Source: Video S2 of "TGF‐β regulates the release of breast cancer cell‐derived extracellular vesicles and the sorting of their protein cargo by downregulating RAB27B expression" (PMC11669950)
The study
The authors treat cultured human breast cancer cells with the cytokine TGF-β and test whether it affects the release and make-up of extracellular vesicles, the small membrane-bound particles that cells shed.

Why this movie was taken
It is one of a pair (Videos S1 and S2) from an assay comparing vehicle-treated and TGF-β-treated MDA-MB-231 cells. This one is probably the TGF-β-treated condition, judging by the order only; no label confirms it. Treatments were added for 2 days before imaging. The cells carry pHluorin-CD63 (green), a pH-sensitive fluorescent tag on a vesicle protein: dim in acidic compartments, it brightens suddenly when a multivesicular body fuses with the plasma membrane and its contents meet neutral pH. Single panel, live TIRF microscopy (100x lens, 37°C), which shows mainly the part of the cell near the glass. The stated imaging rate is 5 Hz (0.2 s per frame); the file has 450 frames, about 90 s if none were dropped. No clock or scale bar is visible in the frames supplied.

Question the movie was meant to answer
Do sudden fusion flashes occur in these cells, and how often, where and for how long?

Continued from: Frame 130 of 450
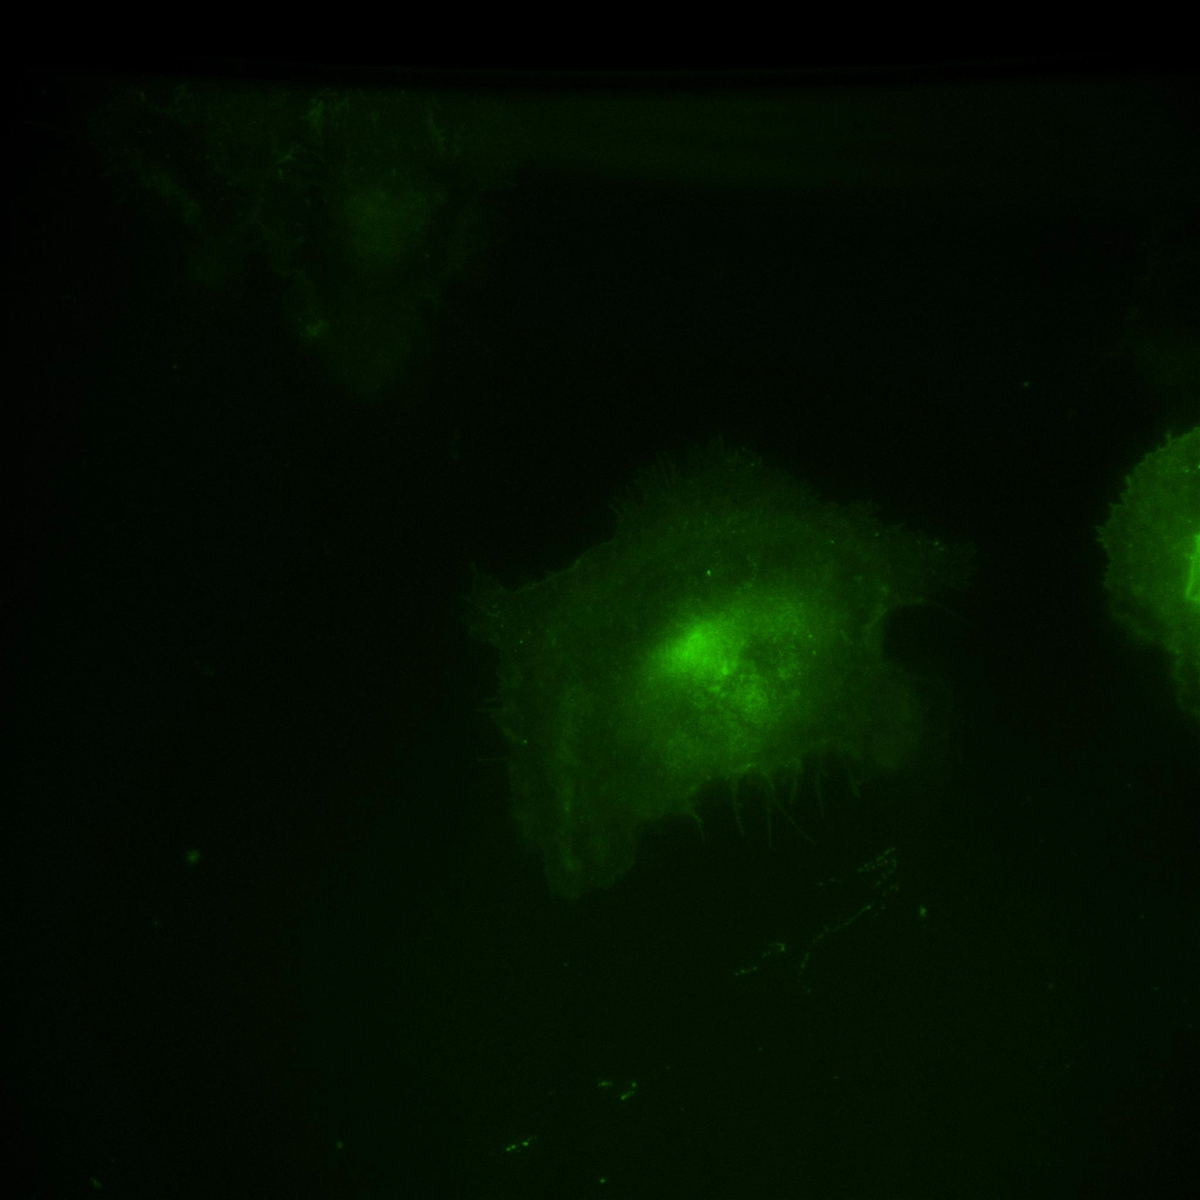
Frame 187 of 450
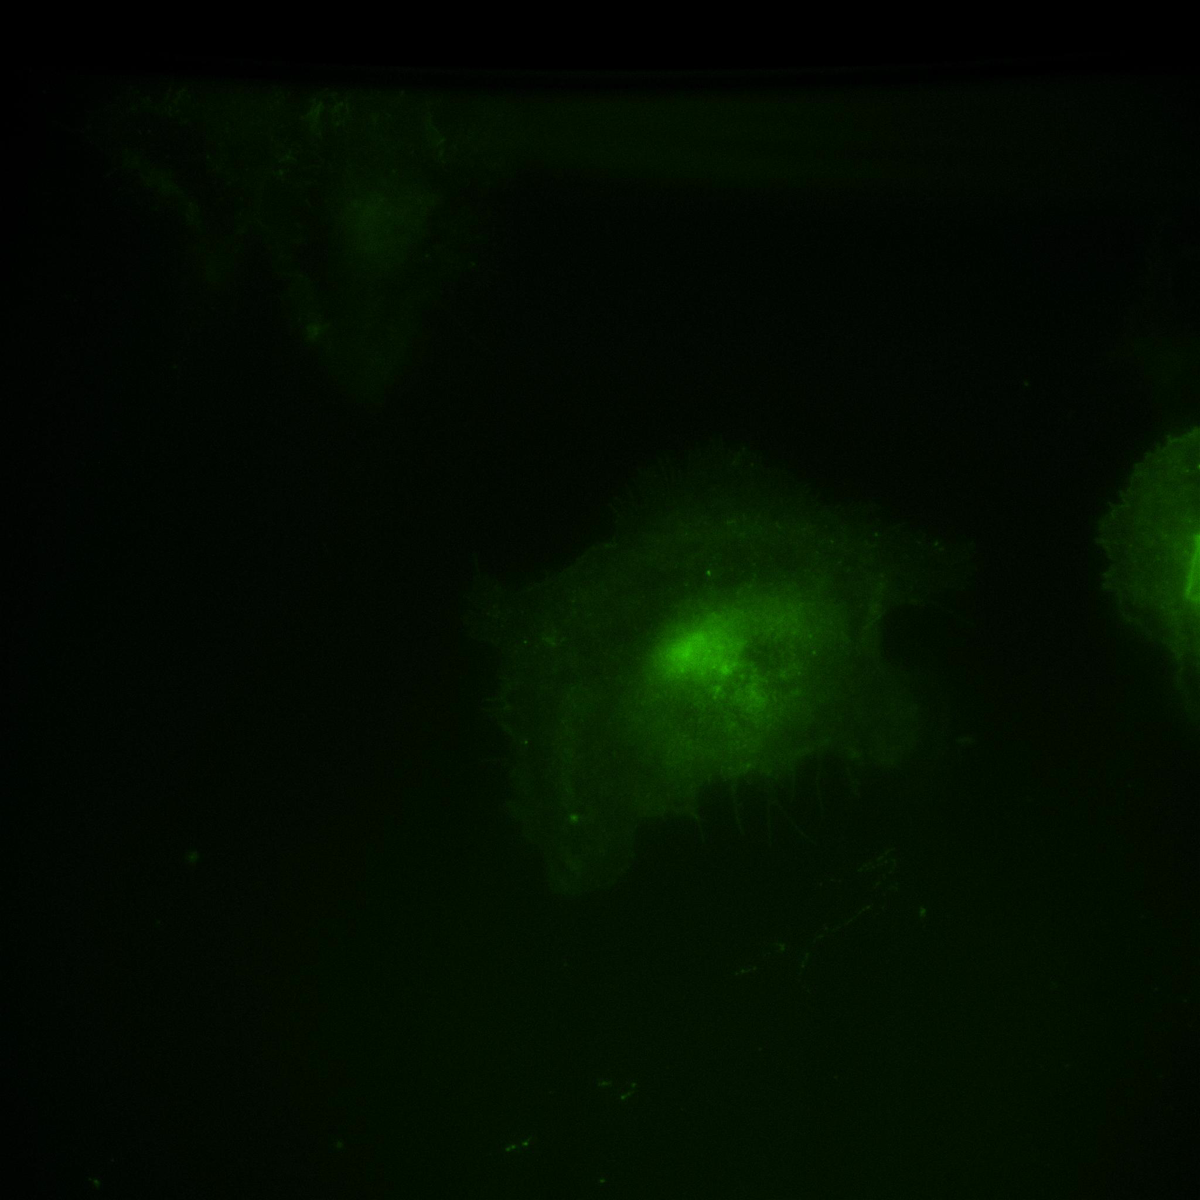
Brief fusion-like flashes continue in two cells. In the bright neighbour, a CD63 punctum lights within one step at about 27.4 s, drops sharply in the next 0.2 s and leaves a weak remnant for about a second. In the central cell, three puncta light just as suddenly in the upper periphery, at about 31.8, 34.2 and 35.4 s, each at a separate fixed site and each fading within roughly 0.4 to 1 s. This is what acidic bodies opening at the plasma membrane would do, though such short signals could also come from small CD63 carriers that add membrane and release few exosomes.

A stronger punctum appears in the central cell's lower lobe only at 37.2 s, the end of the interval. With no frames after it, a fusion cannot be separated from a vesicle passing through the evanescent field. A CD63-positive particle on the bare glass beyond the soft-edged lobe changes position from frame to frame at about 36.8 to 37.2 s, so vesicles are drifting in the medium at that moment.

The older punctum above the perinuclear patch persists, still behaving like a long-lived deposit. The cell outline changes little, so the soft-edged lobe's retraction has largely paused.

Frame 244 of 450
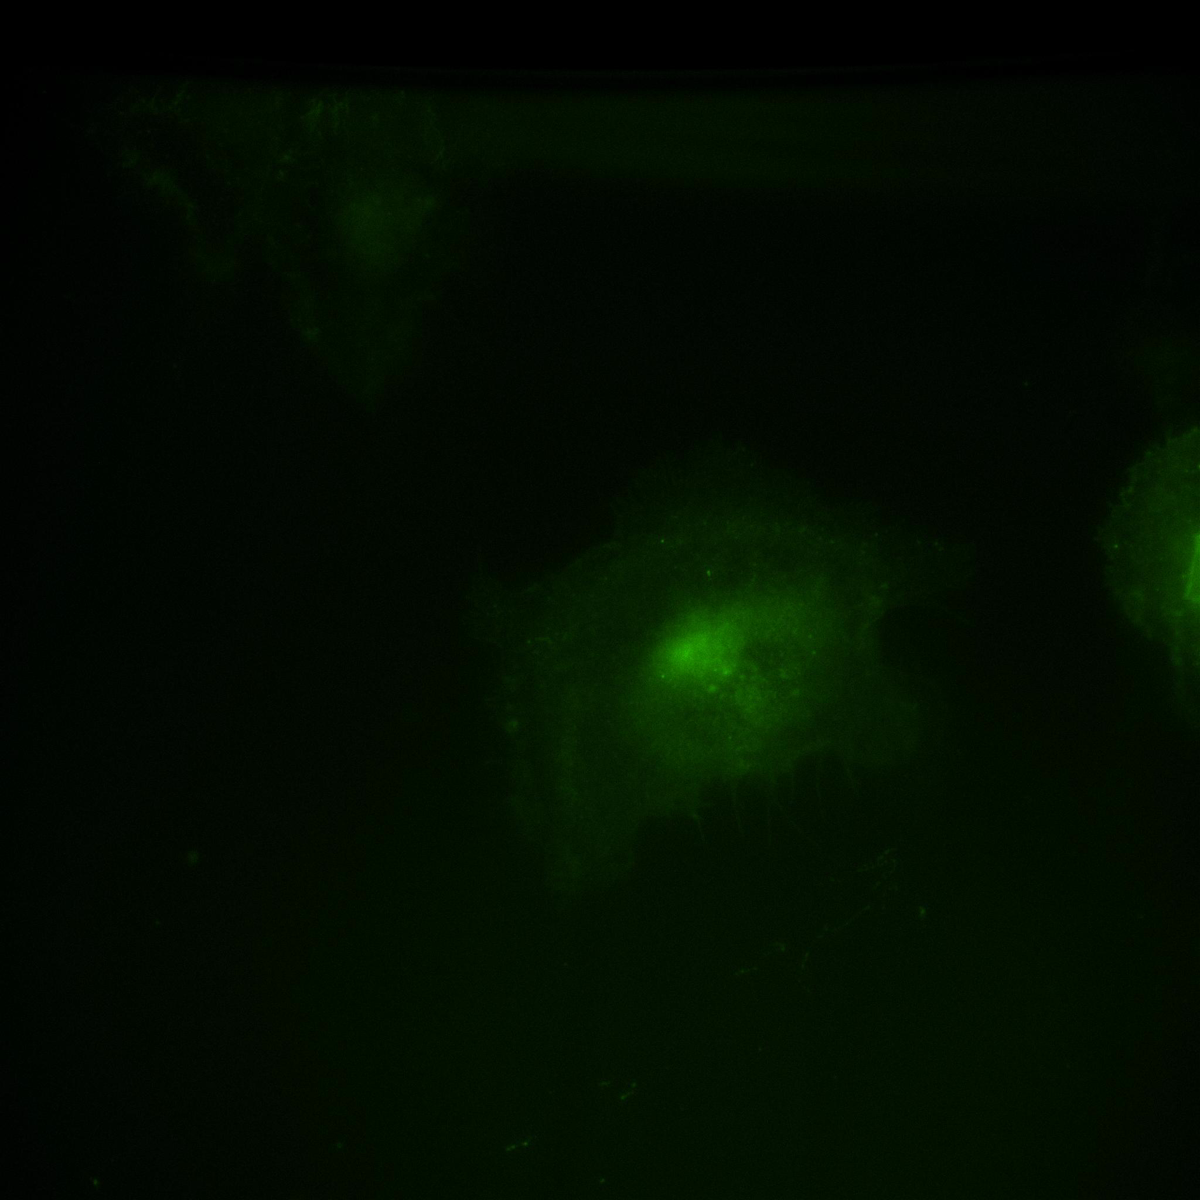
The interval brings the best fusion candidates so far. In the bright neighbour, a CD63 punctum near the free margin lights within one 0.2 s step at about 45.6 s, stays at one site and fades slowly, still lit at 48.6 s. In the central cell, another lights just as abruptly at about 46.4 s on the flank of the perinuclear patch and also dims slowly in place. Sudden onset, fixed position and gradual loss fit multivesicular bodies opening to neutral medium and their exosomes or CD63 dispersing. A third punctum appears at about 48.4 s in the central cell's upper periphery. Since one candidate lies beside the perinuclear patch, secretion is not confined to the cell edge.

The lower-lobe punctum does not behave this way. It shifts between two successive frames and is gone by 37.6 s, after about 0.4 s, so it was more likely a vesicle passing through the evanescent field. The particle beyond the soft-edged lobe vanishes as quickly.

The long-lived spot at the central cell's left margin brightens at about 38.8 s, then slides along the margin from about 45.4 s and turns softer, so it is a mobile vesicle, perhaps joined by another. Cell outlines barely change.

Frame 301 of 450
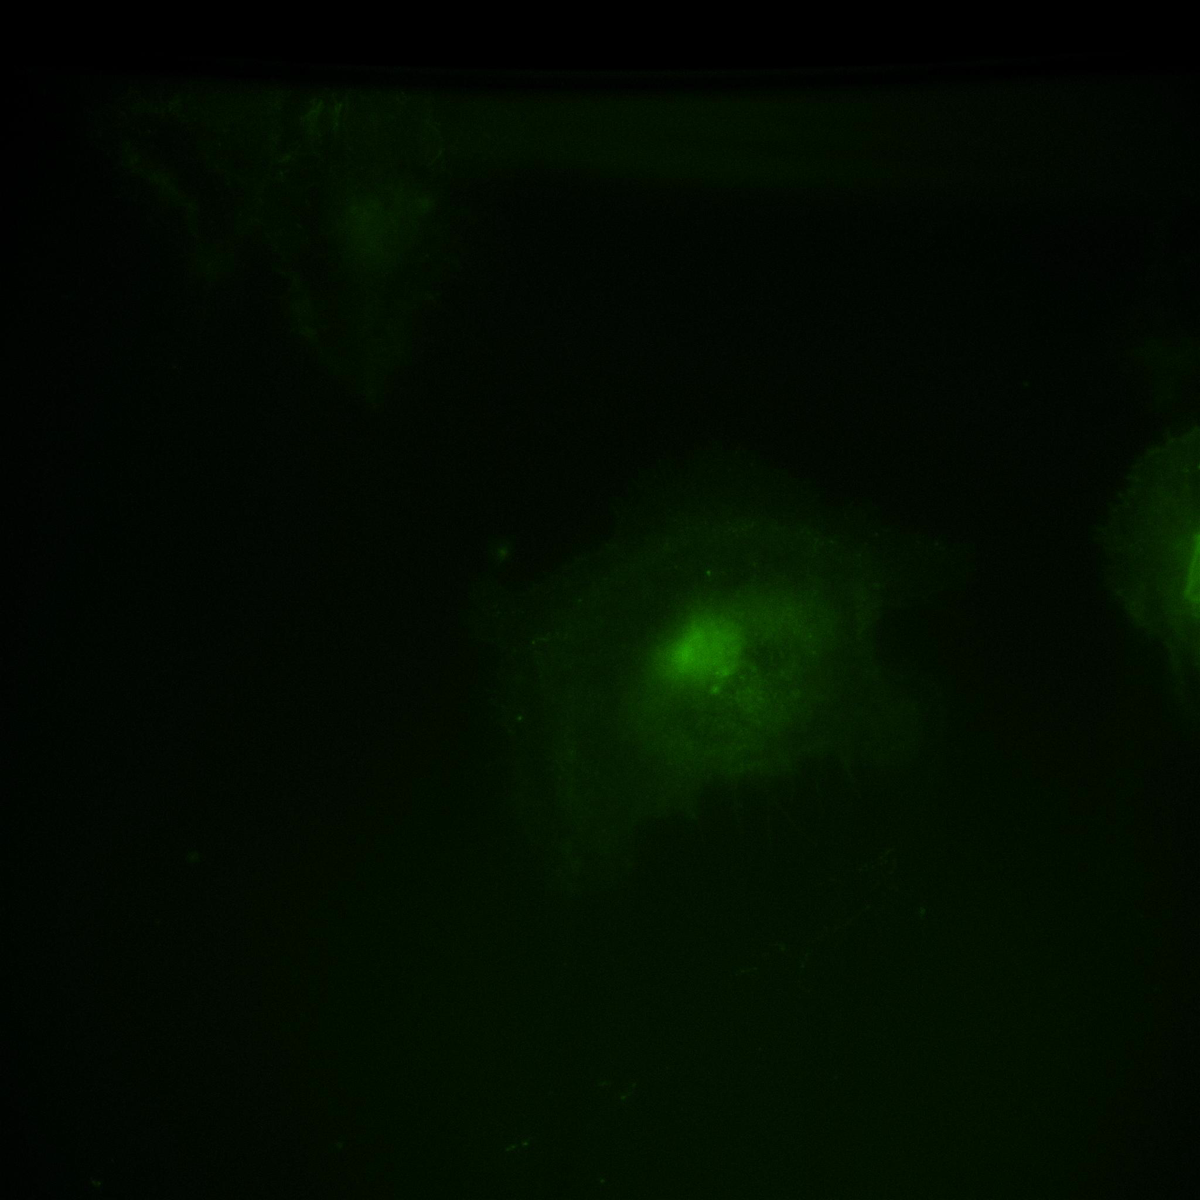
The three recently fused candidates all fade, and their lifetimes differ. In the central cell, the upper-periphery CD63 punctum is gone by about 49.2 s, roughly 0.8 s after it lit, while the one beside the perinuclear patch lasts until about 49.6 s, some 3 s in all. The bright neighbour's punctum fades by about 51 s after some 5 s. None is seen to travel, and the older punctum above the perinuclear patch stays sharp, so bleaching or a focus change does not explain the losses. Rapid exosome release or CD63 spreading into the plasma membrane does; the longer signals may mark bodies whose exosomes were held beneath the cell for longer.

The left-margin spot shifts and alternates between soft and compact, as a loosely tethered vesicle moving toward and away from the glass would. The particle just beyond the upper-left margin at about 59.6 to 60 s also flickers and shifts, but it lies outside the visible cell and is probably drifting.

Perinuclear CD63 gathers into a rounder mass with a clearer border beside the darker region, changing gradually from about 52 s. Golgi or endosomal membranes are probably rearranging, although a small focus change could contribute. The cell outline barely moves, and no new convincing fusion appears.

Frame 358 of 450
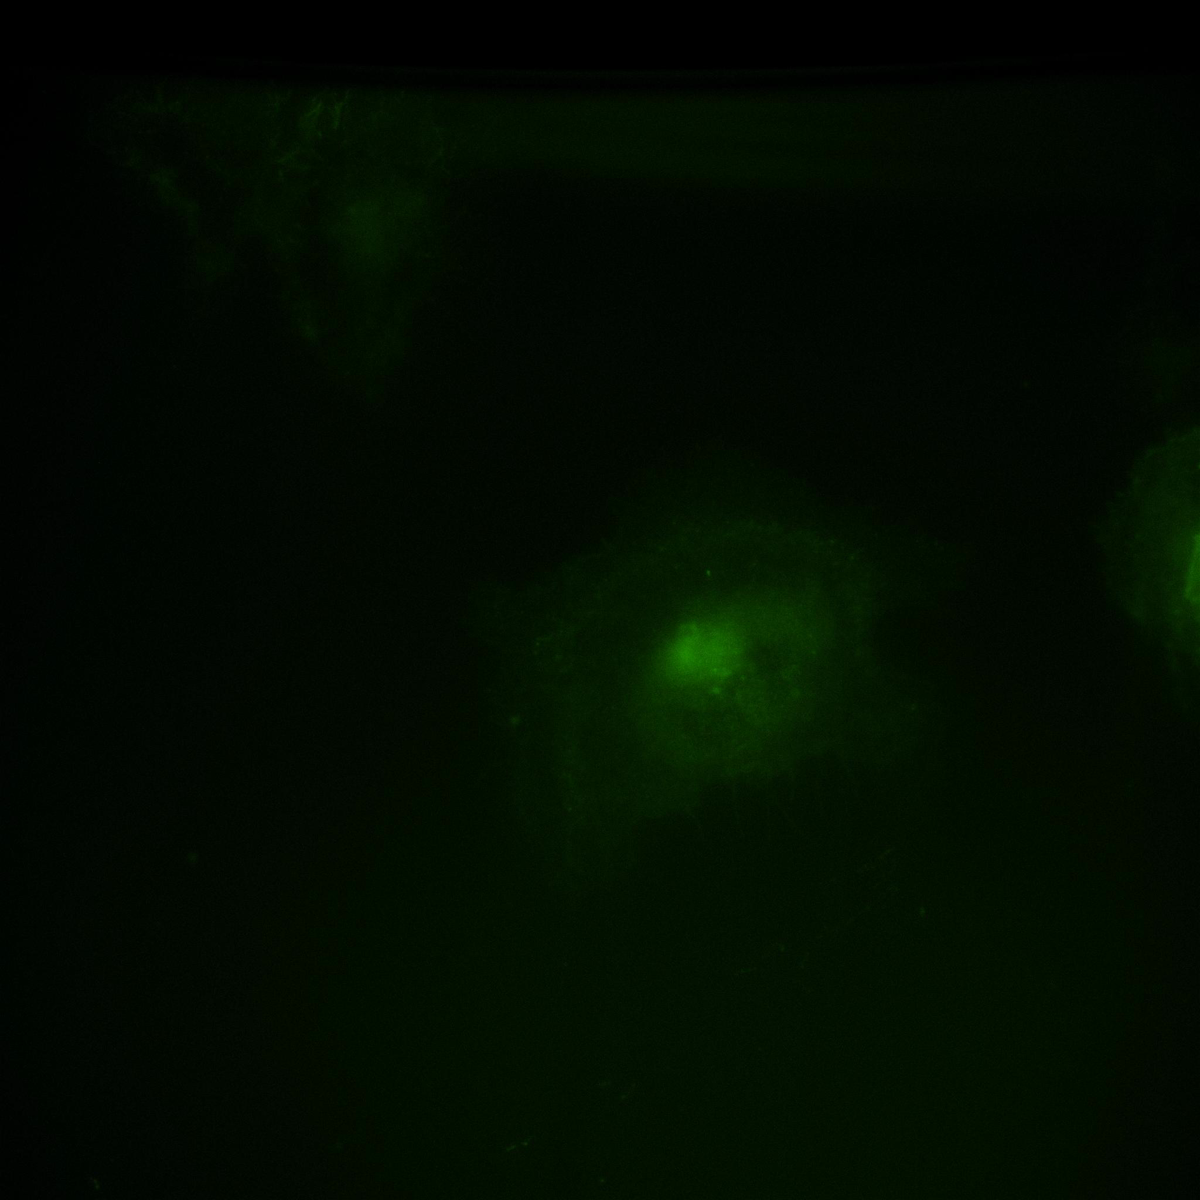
The central cell gives one fusion-like flash in an otherwise quiet interval. A CD63 punctum appears in its periphery toward the pointed protrusion at about 68.2 s, peaks at 68.4 s, then collapses into a wider, dimmer patch that fades over roughly the next second. Centre brightness falls while the surrounding membrane gains signal, as expected when a vesicle fuses and its CD63 spreads sideways into the plasma membrane. Such quick spreading suggests that much of the CD63 was in the limiting membrane, so this could be a small carrier releasing few exosomes. General dimming makes weaker events easy to miss.

The left-margin spot repeatedly changes between compact, faint and blurred while staying in nearly the same place. One fusion would not recur this way, so this strengthens the case for a loosely tethered vesicle bobbing near the glass; repeated fusion at one site is less likely.

The blurred particle beyond the upper-left margin is gone by 62 s, and others touch the glass briefly at scattered places outside the cells between about 66 and 69 s. All fit drifting vesicles or fragments. The older punctum above the perinuclear patch stays fixed, and the rounded perinuclear mass and cell outline barely change.

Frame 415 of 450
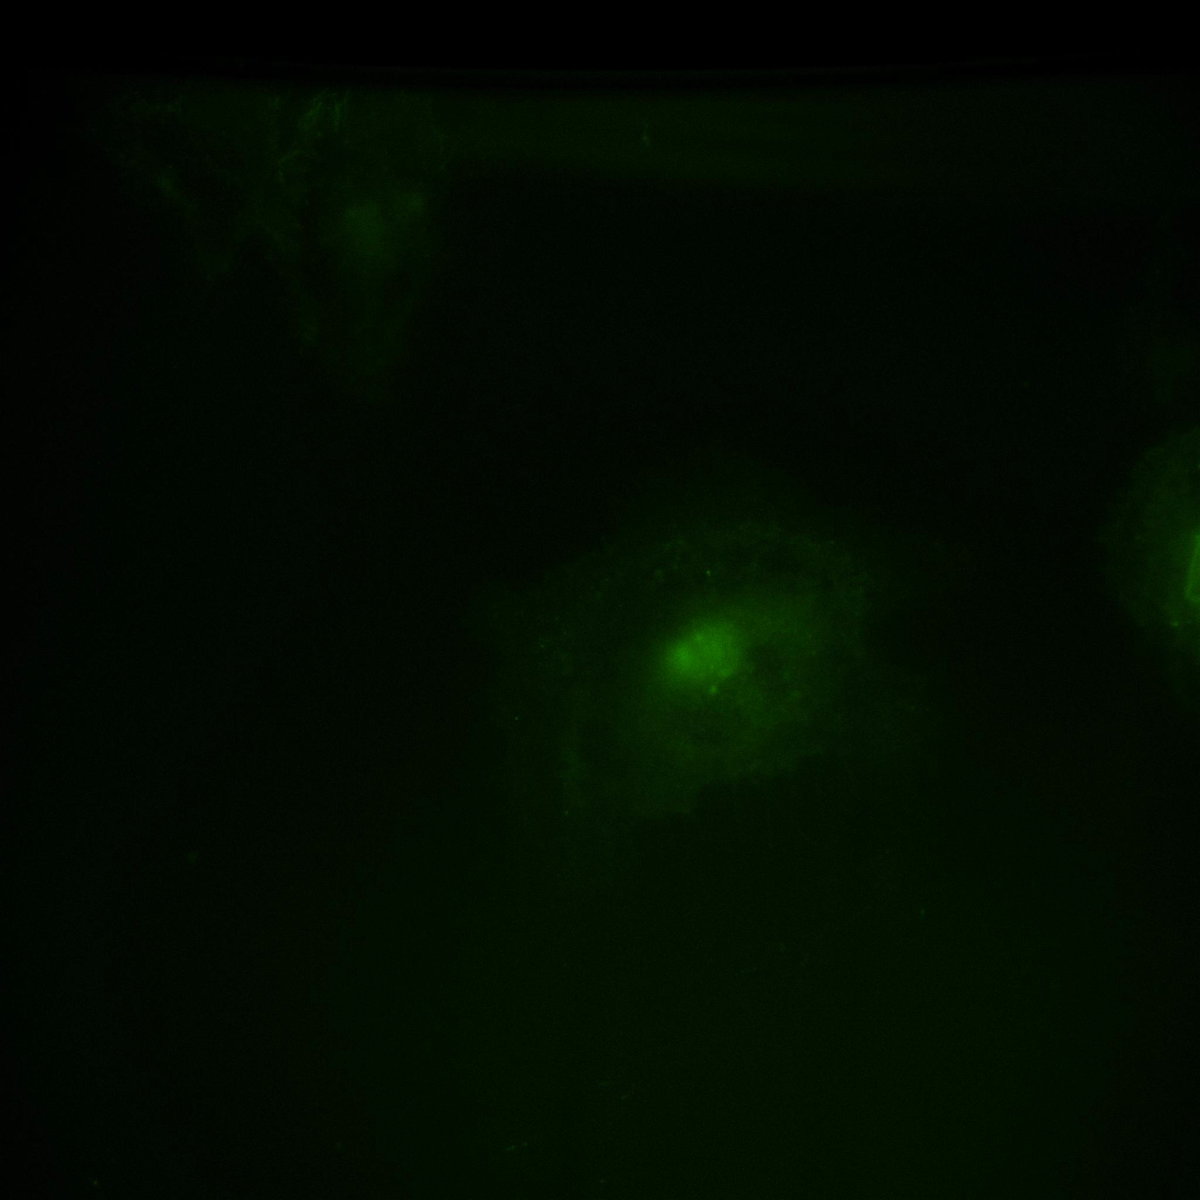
The bright neighbour resumes secretion-like activity. A CD63 punctum lights within one 0.2 s step at about 76.8 s near its lower free margin, stays at that site and is still lit at 82.8 s. A second lights close beside it at about 78.6 s and has largely faded by 82.8 s. Two abrupt onsets so near each other hint at a local site where multivesicular bodies dock and fuse, or at one compartment opening in stages; two events cannot decide. Six seconds of signal at a fixed place fits exosomes held beneath the cell better than CD63 spreading freely into the membrane.

The other cells give no convincing fusion. In the faint neighbour, a granule near the margin facing the central cell brightens only gradually around 80 s at a place already faintly lit. In the central cell, weak spots beside the older punctum change position between frames, so they are probably mobile carriers already at neutral pH.

The left-margin spot sharpens again without moving away, as a tethered vesicle would. A particle appearing at the end beyond the visible cell margins is probably drifting. The granules beside the dark perinuclear region become less distinct, through organelle movement, bleaching or slight defocus, while the cell outline barely changes.

